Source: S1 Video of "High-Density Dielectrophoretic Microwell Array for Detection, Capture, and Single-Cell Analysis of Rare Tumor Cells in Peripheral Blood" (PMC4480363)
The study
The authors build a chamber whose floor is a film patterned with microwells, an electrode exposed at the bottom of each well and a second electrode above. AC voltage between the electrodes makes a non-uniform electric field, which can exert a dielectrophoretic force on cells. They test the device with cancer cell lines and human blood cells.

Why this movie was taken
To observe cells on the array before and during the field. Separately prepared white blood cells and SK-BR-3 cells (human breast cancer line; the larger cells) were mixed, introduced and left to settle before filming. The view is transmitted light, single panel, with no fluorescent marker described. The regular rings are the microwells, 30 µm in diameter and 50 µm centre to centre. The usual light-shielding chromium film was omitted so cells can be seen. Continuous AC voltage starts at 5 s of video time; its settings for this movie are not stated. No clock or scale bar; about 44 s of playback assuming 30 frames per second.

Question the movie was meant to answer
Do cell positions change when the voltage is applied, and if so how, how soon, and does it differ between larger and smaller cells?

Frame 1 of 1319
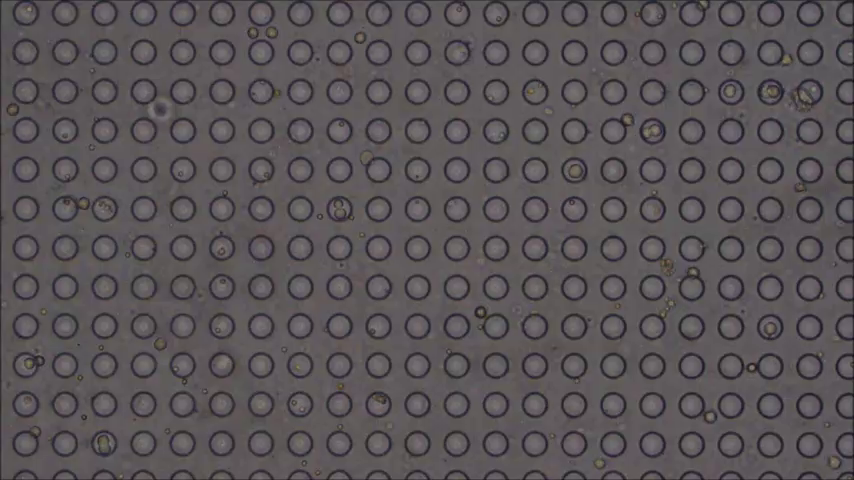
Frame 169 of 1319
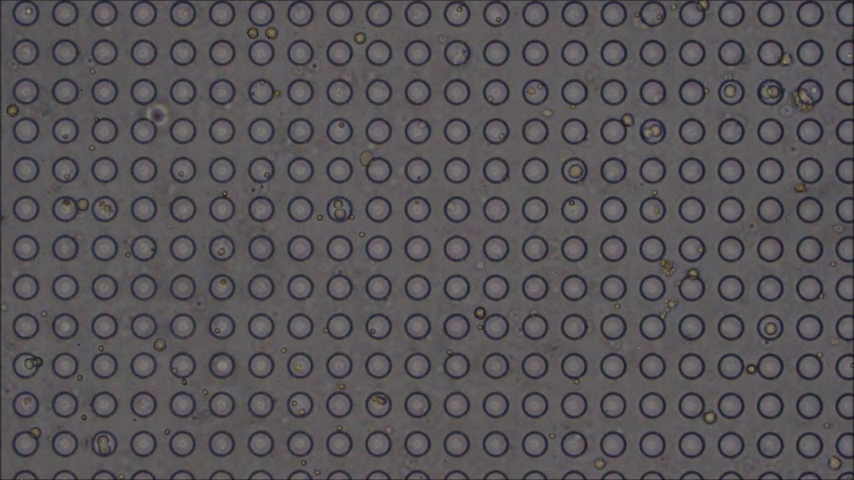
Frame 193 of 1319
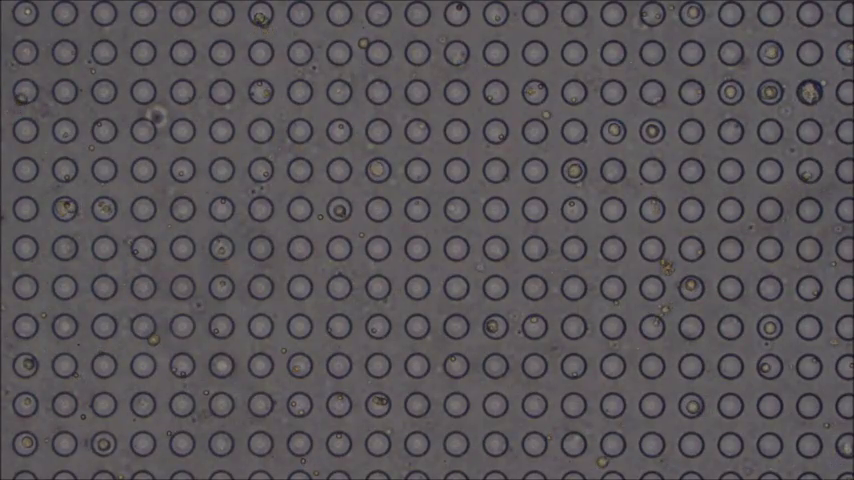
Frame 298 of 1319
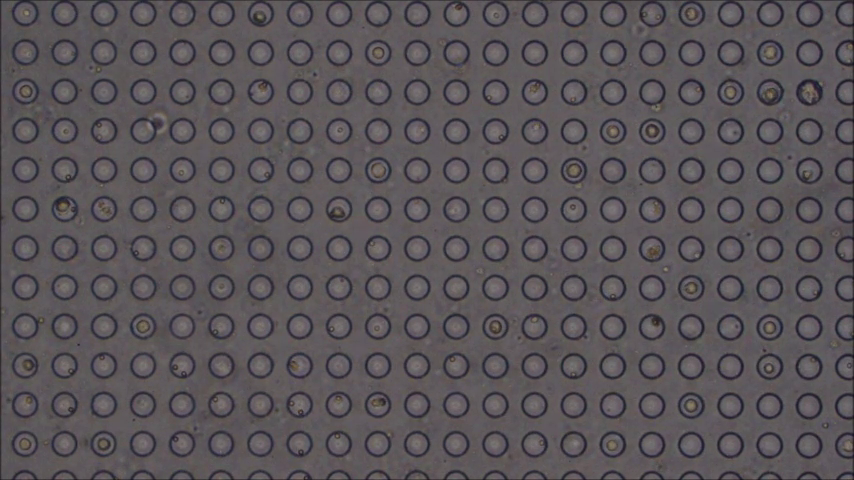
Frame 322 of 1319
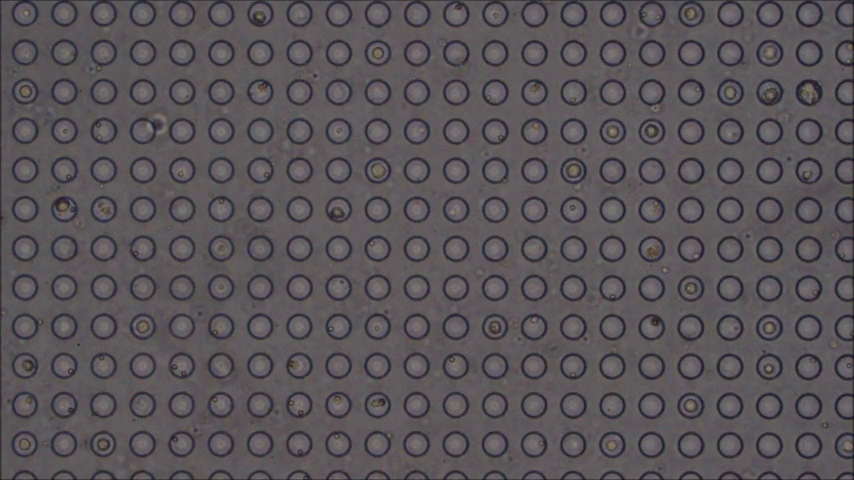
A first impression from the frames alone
One small body moves to the well centre and stays there, opposite to the other small cells. Seen: before the field this body sits about 8-9 µm off centre. After onset it creeps inward (still off centre at 189-193, less at 226-264, nearly central by 298) and stays central to the end. Other small cells rest at rims, and Note 7 describes one going from centre to rim. Established: cells or particles less polarisable than their medium move to field minima (negative dielectrophoresis). Inference: if the rim is a field maximum, this body may be responding with the opposite sign, for example a leaky dead cell, a ghost or a non-cell particle. The same voltage would then sort bodies by electrical state inside a well. It weakens the summary's general statement that small cells rest at rims.

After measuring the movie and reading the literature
Some small bodies slide to well centres
When the voltage comes on, 6 of 17 similar small bodies already lying off-centre inside the microwells glide to the well centre and stay there, while 8 end at the rim; the film cannot show whether this is an opposite electrical response, a different depth in the well, or flow.

The cause is not shown: body height, wall angle, viability, frequency and flow could not be tested in this single film.

What is seen is firm. Relative to a lattice refitted in every frame, the body in row 5, column 14 stays 9.2 um from centre for about 150 frames, has shifted by frame 193, relaxes with a time constant near 112 frames and ends 0.6 um from centre. It is not alone. Of 17 bodies in its size bin already inside wells, 6 end within 2.7 um of centre, 8 at the rim and 3 between. One larger body and one tiny particle also centre. Two bodies go outward at once; four go inward and then out to the rim. The first reader's "one body" is a minority class, and "opposite" is only part of the picture.

Does centring mean an opposite electrical sign? Not by itself. All 13 listed cells drawn in from outside by the field end within 2.7 um of centre, and one of them entered at the side and then moved from 7.1 to 2.7 um. Those cells are larger, so the comparison is imperfect.

I prefer, at about 40%, one positive response whose direction depends on height in the 40 um deep well. My field model gives inward motion low down and outward motion near the mouth, at about the observed speed, but only if the walls overhang by a few degrees. Straight walls give no radial force at the floor, the opposite taper reverses it, and the paper's schematic draws vertical walls. Appearance before the field overlaps between centring and rim-bound bodies, so it gives no independent evidence of height.

Negative dielectrophoresis of a poorly polarisable subset remains open, about 25%. For it: same-size neighbours move opposite ways, and 0 of 37 small detections in initially empty wells ended within 4 um of centre, against 5 of 35 in occupied wells (p = 0.023; a rough census). Against it: the field-captured cell that centres, the in-then-out paths, and the expected expulsion along the axis. Flow is about 20%; larger bodies moving faster and neighbours in opposite senses speak against it without excluding it. Two bodies drifted inward before onset.

The text passages and figures opened do not report in-well motion. Nearest known is centre-versus-edge sorting of beads on dot electrodes (PMC4029698). What is left as new is small: both fates, and mixed paths, among unlabelled bodies in one array. A focus series, beads and a frequency sweep would decide.

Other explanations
Negative dielectrophoresis of a low-polarisability subset (leaky or dead cells, ghosts, debris), about 25%. For: same-size bodies at similar radius move opposite ways at once; 0 of 37 small detections in initially empty wells ended within 4 um of centre, against 5 of 35 in occupied wells (Fisher p = 0.023; rough, includes debris, and the size filter missed 0,12; 3,1; 5,14 and excluded 9,19); the mouth edge is the field maximum. Against: a body drawn in by the field (9,19) also centres; the straight-wall floor has almost no radial gradient; higher up the force should also push the body out along the axis (inference), yet it stays about 38 s; no viability or polarisability marker.
AC electro-osmotic or electrothermal flow, about 20%. For: could push inward at the floor and up the axis and give the in-then-out paths (inference). Against: neighbours move in opposite senses; motion is faster for larger bodies (tau 9 frames for 6,5; 27-112 for same-size bodies; about 520 for 10,15), though near-wall shear could imitate this. No passive tracer test was possible.
Sloped floor, release from the wall, or pre-existing drift, about 8%: most bodies were near still for about 150 frames, but 0,0 and 3,8 drifted inward beforehand.
Tracking artefact, about 2%: visible by eye in registered strips.
Other, about 5%.

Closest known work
Nearest: PMC4029698 (opened, passages): polystyrene beads over dot electrodes concentrate at the dot centre under negative and at the edge under positive dielectrophoresis. Same: centre-versus-edge sorting in a circular field region. Differs: beads, known frequency response, no deep resist well. Left as new: only that both end positions, and in-then-out paths, occur among unlabelled small bodies in this one array and film; the sign is not shown.
PMC4641639 (opened, passages): electroactive wells trap cells by positive dielectrophoresis; no centre/rim sorting in passages read. PMC7230867 (opened, passages): cells reverse direction at a crossover frequency; other geometry. PMC3274327 (abstract only): SU-8 cavities with floor electrodes, negative dielectrophoresis used for trapping.

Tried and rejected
Well 9,19 first taken as the target; rejected because its body starts outside the well, later used as a counterexample. First lattice fit returned nothing, replaced. First mosaic failed on plotting. Tracks of 2,4 (late), 4,10 and 3,10 unreliable or faint. The first census size filter missed three centring bodies; a wider per-body census replaced it, where bodies under about 8 um are often lost and objects over 10 um are often clumps or tracked on their halo. Appearance before the field as a height or type marker: groups overlap (centring 0-22, rim-bound 4-27 grey levels), so it does not discriminate. Flow: no passive tracer test.

